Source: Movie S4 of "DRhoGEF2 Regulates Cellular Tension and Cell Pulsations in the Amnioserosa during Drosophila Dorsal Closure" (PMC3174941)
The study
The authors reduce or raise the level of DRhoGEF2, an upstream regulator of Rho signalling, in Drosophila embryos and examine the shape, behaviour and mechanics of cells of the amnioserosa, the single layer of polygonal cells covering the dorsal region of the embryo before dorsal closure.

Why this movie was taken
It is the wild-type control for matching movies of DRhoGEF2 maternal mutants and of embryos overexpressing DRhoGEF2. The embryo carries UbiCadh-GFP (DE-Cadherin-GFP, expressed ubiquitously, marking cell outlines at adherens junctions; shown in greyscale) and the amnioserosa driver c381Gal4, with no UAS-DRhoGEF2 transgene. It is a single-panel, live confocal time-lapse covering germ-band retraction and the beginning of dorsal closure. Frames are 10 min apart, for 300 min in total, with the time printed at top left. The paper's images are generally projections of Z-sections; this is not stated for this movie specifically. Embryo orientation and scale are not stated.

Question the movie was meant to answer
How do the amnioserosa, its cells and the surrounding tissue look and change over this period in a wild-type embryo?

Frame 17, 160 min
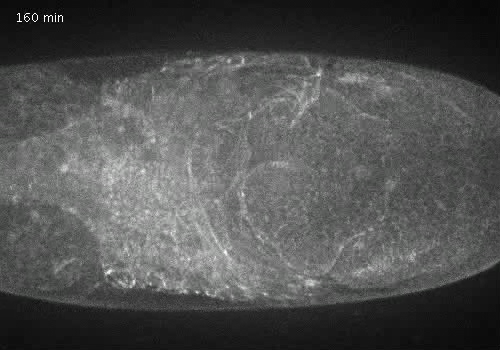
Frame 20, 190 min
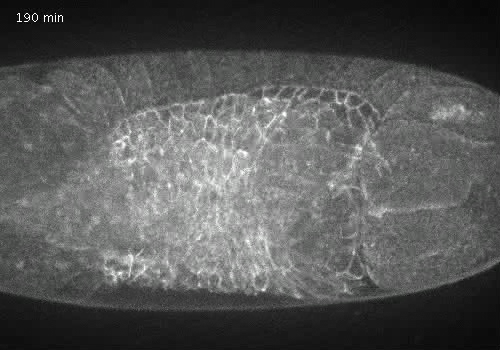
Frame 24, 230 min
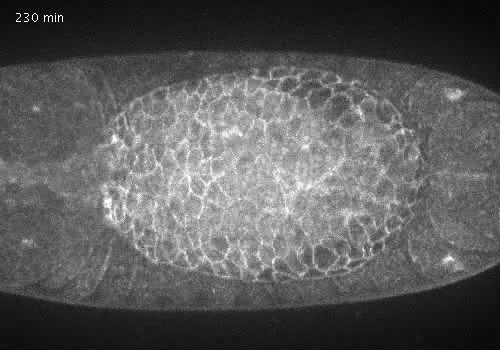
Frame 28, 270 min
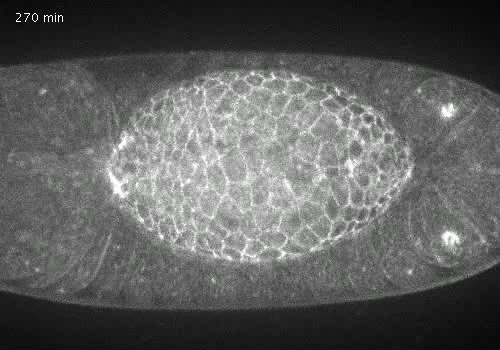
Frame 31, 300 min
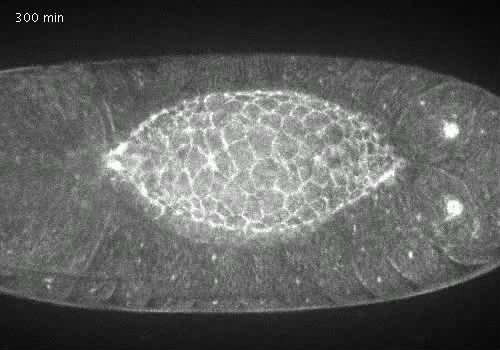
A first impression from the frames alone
The anterior corner starts closing during germ-band retraction, long before the flanks converge. Seen: DE-Cadherin-rich clusters of tiny outlines form at both anterior corners at about 160-170 min. They approach each other almost continuously and merge into the single bright anterior corner by about 290 min. By eye, more than half of the initial gap is lost before 230 min, when the lateral margins have barely begun to converge. The notes describe convergence of the corners and, separately, a bright anterior corner, but do not link them as one 120-min process that overlaps retraction. Inference: the anterior end may close under its own programme, such as dorsal head movements or early local contraction, and not as the end point of trunk closure. Rolling in frames 17-23 distorts the gap, but the approach continues after the view becomes symmetrical.

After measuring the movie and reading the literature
Front corners approach during germ-band retraction, then slow
In one normal fly embryo, the two front corners of the tissue patch covering the back lost about two thirds of their separation while the germ band was still retracting, then slowed, and met only about an hour later when the sides also closed; what pulls them is untested.

What could not be tested comes first: there is one wild-type embryo, no head marker and no ablation, so the cause of the movement below is open, and my one indirect test of it gave opposite answers in two embryos.

During germ-band retraction the amnioserosa unfolds over the embryo's back, bounded by head epidermis in front and lateral epidermis at the sides. The first reader noticed that its front corners approach early. That is real. The embryo rolls, so I unwrapped each frame onto a cylinder fitted to its outline and measured the angle between the corner clusters, which a rigid roll cannot change. The gap falls from 87 degrees at 170 min to 28 at 230, slows to 18 by 260-270, then drops to 3 by 290. The slow phase still moves at about a quarter of the first rate. A larger assumed radius leaves the fractional loss unchanged.

Two details need correcting. The approach is fast-slow-fast, not nearly continuous. The flanks are not still: they narrow about 20% during retraction, plateau, then close. The corners, at 68%, outpace them.

In the DRhoGEF2-overexpressing embryo the corners also lose most of their gap while the tail is retracting, 92 to 39 degrees, then slow, but the flanks narrow too, by 31% and continuing. So early approach occurs in 2 of 2 embryos showing both corners. The mutant movie shows one corner and cannot be scored.

Convergence of head epidermis is my best guess, at slightly under even odds. In the wild type, the midline wedge between the head lobes narrows in step with the corners. In the overexpressing embryo it does not narrow until after the fast phase, although a bright yolk-like patch spoils that measurement. Graded narrowing of the whole opening and local contraction of amnioserosa cells both remain possible.

The source paper's passages and Figs 1-3 do not address this; its closure series begins after retraction. The idea is largely known: the two ends are stated to form corners by different mechanisms, with a broad, blunt front when retraction ends, and dorsal ridge fusion is used to mark the start of closure in Megaselia and accompanies early closure in Drosophila. What I did not find in the passages read is the measured early narrowing and slowing. This is a modest refinement. A dorsal ridge marker in several wild-type embryos, with ablation of head epidermis versus anterior amnioserosa at about 180 min, would settle the cause.

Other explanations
(1) One graded narrowing of the whole opening as the germ band withdraws, strongest at the front: about 25%. FOR: same timing; flanks narrow about 20% (S4) and 31% (S6); the S6 opening is a smooth wedge, narrow in front. AGAINST: corners lose 68% and 58%, and the S4 flanks plateau at 230-270 min while corners still creep in.
(2) Local contraction of corner or front amnioserosa cells: about 25%. FOR: small, bright, crowded outlines at the corners; S6, with raised Rho signalling in this tissue, has small cells and narrowing everywhere, without head-wedge narrowing in the same period. AGAINST: S6 corners are not faster than S4 (92 to 39 in 100 min versus 87 to 28 in 60), though not stage-matched. No corner cell areas were measured.
(3) Rotation or projection artefact: under 5%.
(4) Different cells at successive times: not excluded for cells, but as a tissue landmark the corner is continuous, and the margin at x=128 narrows independently, 105 to 65 deg by 230 min.

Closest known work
NEAREST: PMC7642946 (opened, keyword passages): the two canthi form by different mechanisms; at the end of germ-band retraction the anterior margin is very broad and blunt, its canthus forms over yolk, and it forms soon after the posterior one. Same: separate anterior corner formation; S4 still has a gap of about 30 deg when retraction ends. Left as new: the measured narrowing that precedes the blunt margin, and the slow phase.
PMC6027880 (opened, passages): anterior end blunt before closure; a deficiency rarely forming the anterior canthus, some embryos with head holes. No time course found.
PMC5851697 (opened, passages; Megaselia): dorsal ridge fusion marks the start of closure, before flank seaming. Same order; different fly; no retraction-stage gap seen.
PMC5359570 (opened, passages; Drosophila, from stage 13): dorsal ridge and segments begin to fuse at the midline 79-135 min into imaging. Same movement; starts later, no corner measurement.
PMC9574642 (opened, passages): yolk extension between brain anlagen in Megaselia, resembling the wedge.
Wells et al. and VanHook & Letsou, cited there, were not opened and may describe this.

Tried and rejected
Rotation: rejected. Wrong surface radius: same fractional loss at +10 and +25%. Single-point margins were noisy and replaced by traced margins, which still dip. Head wedge as driver test: agrees in S4, not in S6, confounded in both; I lowered the head explanation from 60 to 45%. Wedge at x=100 unusable once amnioserosa cells enter. A strictly independent corner programme: not supported, flanks narrow too. Almost-continuous approach: replaced by fast-slow-fast. A full pause: not shown, slope at 230-270 min is -0.25 deg/min.

